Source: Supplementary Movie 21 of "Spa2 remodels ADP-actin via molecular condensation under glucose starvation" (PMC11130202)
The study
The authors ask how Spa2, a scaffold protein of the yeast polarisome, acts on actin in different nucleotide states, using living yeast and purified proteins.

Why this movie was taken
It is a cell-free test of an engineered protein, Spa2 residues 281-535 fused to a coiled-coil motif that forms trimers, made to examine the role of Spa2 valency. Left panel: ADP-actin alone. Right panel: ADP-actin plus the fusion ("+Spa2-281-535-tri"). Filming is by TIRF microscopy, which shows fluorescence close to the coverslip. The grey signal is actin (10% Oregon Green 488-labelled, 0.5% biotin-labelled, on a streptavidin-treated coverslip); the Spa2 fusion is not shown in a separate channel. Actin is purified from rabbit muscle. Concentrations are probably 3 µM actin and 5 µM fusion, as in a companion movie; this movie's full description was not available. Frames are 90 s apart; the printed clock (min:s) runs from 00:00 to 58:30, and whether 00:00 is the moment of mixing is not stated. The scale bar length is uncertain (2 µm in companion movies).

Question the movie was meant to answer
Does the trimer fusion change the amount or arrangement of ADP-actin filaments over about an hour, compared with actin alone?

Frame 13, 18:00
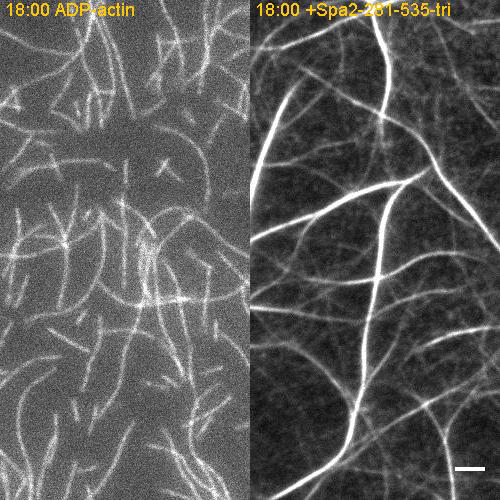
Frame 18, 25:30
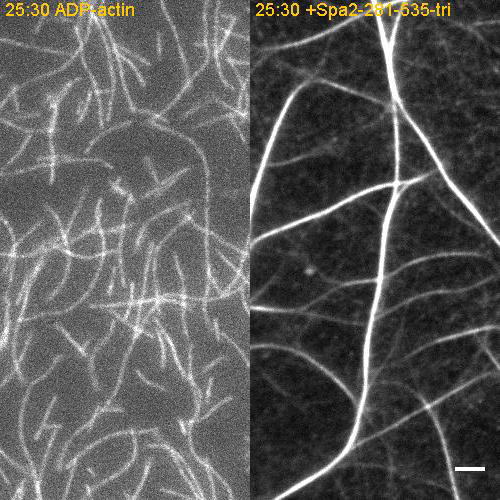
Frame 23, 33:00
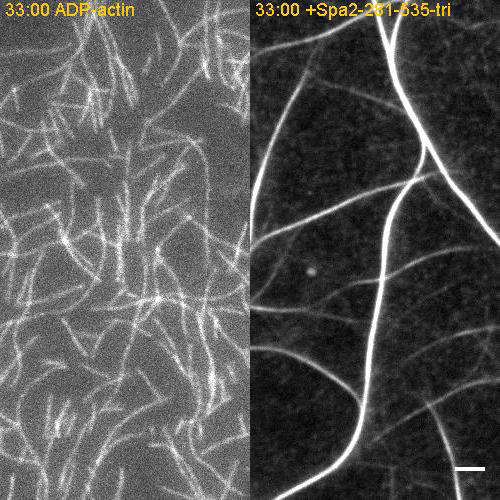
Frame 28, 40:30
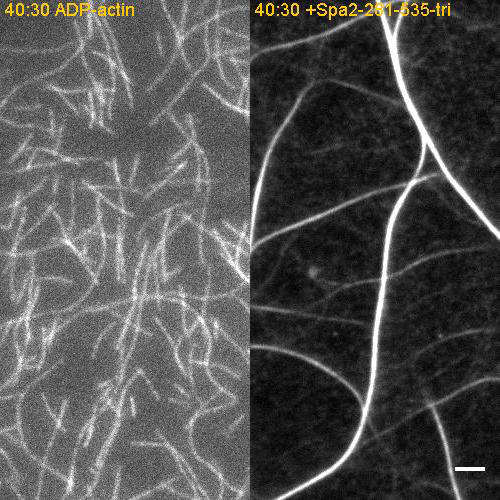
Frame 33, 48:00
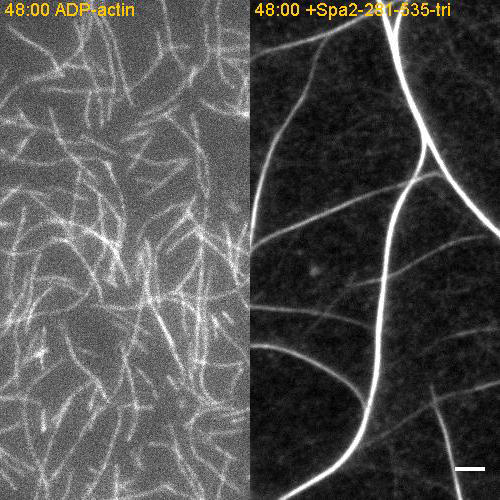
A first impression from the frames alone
A motor-free zipper advances in a burst, bends a bundle into a hook, then arrests. Seen: the junction creeps until 25:30, runs down the right-hand bundle by 30:00 (about 3 µm if the bar is 2 µm), bends the nearly straight link into a hook, and then holds its place to 58:30. Established: adhesion between crosslinked filaments can do work against bending, and passive crosslinkers in other systems can generate force. Inference: the resting shape of the hook is a force balance, so its curvature and the bundle stiffness could give the adhesion energy per length supplied by the Spa2 trimer. The creep-burst-stop time course suggests that a pinning contact failed before the burst; smooth relaxation would not look like this. If native Spa2 clusters act similarly, a polarisome scaffold could pull or align cables without myosin.

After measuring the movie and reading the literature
Actin bundle zips, bends into hook, then stops
In one movie with an engineered Spa2 protein and no motor protein added, the meeting point of two actin bundles crept, ran about 3 micrometres in under five minutes while one bundle bent into a hook, and then almost stopped for half an hour.

The mechanism is untested: no contact or junction was cut, no trimer titration or matched crowding control exists in the opened movies, and no calls remain. What follows concerns one junction in one movie; of two junctions tracked there, one showed run and stop, and none of four other movies was tracked for it.

Purified ADP-actin with an engineered Spa2 fusion coarsens from a mesh into a few bundles. At one Y the junction advances 0.40-0.66 µm per 90 s, stalls for one interval, steps 1.43, 0.96 and 0.87 µm between 25:30 and 30:00, and stops. Neighbouring left arm and trunk barely move in that time, so this is not drift, although the upper bundle shifted 0.25 µm with the first step. The link goes from nearly straight to hooked. The stop is near-complete: the junction recedes about 0.5 µm over the next 27 min.

Seen: two strands join into one and intermediate positions are continuous; the traced path through the link grows by 0.94 µm while the neighbouring bundle does not lengthen. Inferred: zippering by adhesion, with filaments or overlaps sliding into the link.

Pinning and release is possible and not shown. The stalled junction sat on a node with a faint crossing bundle that was absorbed by the next frame. Against it, a second contact began to close in that same frame, the run is only about 1.3-3.6 times faster than the creep, stall and jump averaged together match the surrounding steps, and the other tracked junction shows no burst. The resting curvature cannot give an adhesion energy: filament number and tension are unknown, pixels saturate, contacts lie close by, and the path keeps shortening.

By eye, thick bundles also form with Spa2(1-535) on ADP-actin, while dense ADP-actin with Spa2(281-535), ATP-actin with trimer and ADP-Pi-actin with Spa2(1-535) lack them in methylcellulose buffer. That favours Spa2-dependent adhesion but does not exclude help from crowding.

The paper shows this field before and after in Supplementary Fig. 7j and writes only of 'convergence'. The nearest opened paper measured motor-free actin zipping and stored bending energy with Mg2+; anillin and axons supply passive force and vertex mechanics. What is left as new is one slow, irregular zipper with Spa2: a modest case of a known kind. Filming every 1-2 s over many junctions would decide on pinning.

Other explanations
1. Smooth or irregular viscous zippering with no pin: about 40%. For: small speed contrast, one stalled interval, no burst at the second tracked junction. Against: abrupt stop, and a 1.43 µm step against a noise of 0.15 µm or less. This is a rival to pinning, not to zippering.

2. Depletion by 0.5% methylcellulose as the main adhesion: about 10-15%. Against: dense ADP-actin with Spa2(281-535), ATP-actin with trimer and ADP-Pi-actin with Spa2(1-535) form no thick bundles. Weakness: these were judged by eye, differ in density or nucleotide, and ATP-actin alone shows a few Y-shaped contacts. Crowding alone at matched density was not tested.

3. Flow or drift: under 5%. Neighbouring structures stay near place, although the upper bundle shifted 0.25 µm with the first step, as pulling would also give.

4. A new link forming rather than the old one moving: about 5%. Against: continuous positions in frames 19-21.

5. Residual myosin: about 3%. The buffer is made with 0.3 mM ADP or ATP, presumably ADP here; not tested.

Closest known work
Nearest: PMC4364982 (opened, passages). Mg2+ zips actin filaments and small bundles without a motor; zipped length against time, drag force about 0.15 pN, velocity up to 12 µm/s, bent and stressed links, stored energy 100-200 kT. Same: passive zipping that loads links. Different: Mg2+ in place of a Spa2 fusion, and much faster. Left as new: a single slow, irregular, stopping zipper with Spa2 trimer, at most 1.43 µm per 90 s on average (about 750 times below that maximum; the true peak speed could be higher between frames).

PMC8319318 (opened, passages): anillin, a non-motor crosslinker, slides actin to increase overlap, with pN forces, slowing to an equilibrium; friction discussed. Different: sliding overlaps, not a Y junction.

PMC5478281 (opened, passages): axon zippers as a balance of adhesion, tension and friction at the vertex. Different: axons, bending neglected.

PMC9479110 (fascin bundling during elongation): search listing only, not opened.

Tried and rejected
Phase correlation as a drift measure: confounded by moving bundles; replaced by ridge positions. Some ridge readings at column 280 and of the faint bundle jump between features and were not used. Late quadratic curvature was noisy; path tracing was added, but its maximum in frame 20 falls at row 178 and before the run on the trunk, so single-frame peak curvature is not a clean link measure. Upper Y as a second event: closes from about row 43-50 to about row 30 by frame 34, with several tracker jumps, so no rate is given; no burst was seen. Movie 16 was viewed and not tracked: one Y stays near the same place for many frames and then smooths into a curve. The earlier draft overstated pinning, gave a speed ratio of a thousand, and described Movie 17 as a merging case; these are corrected.

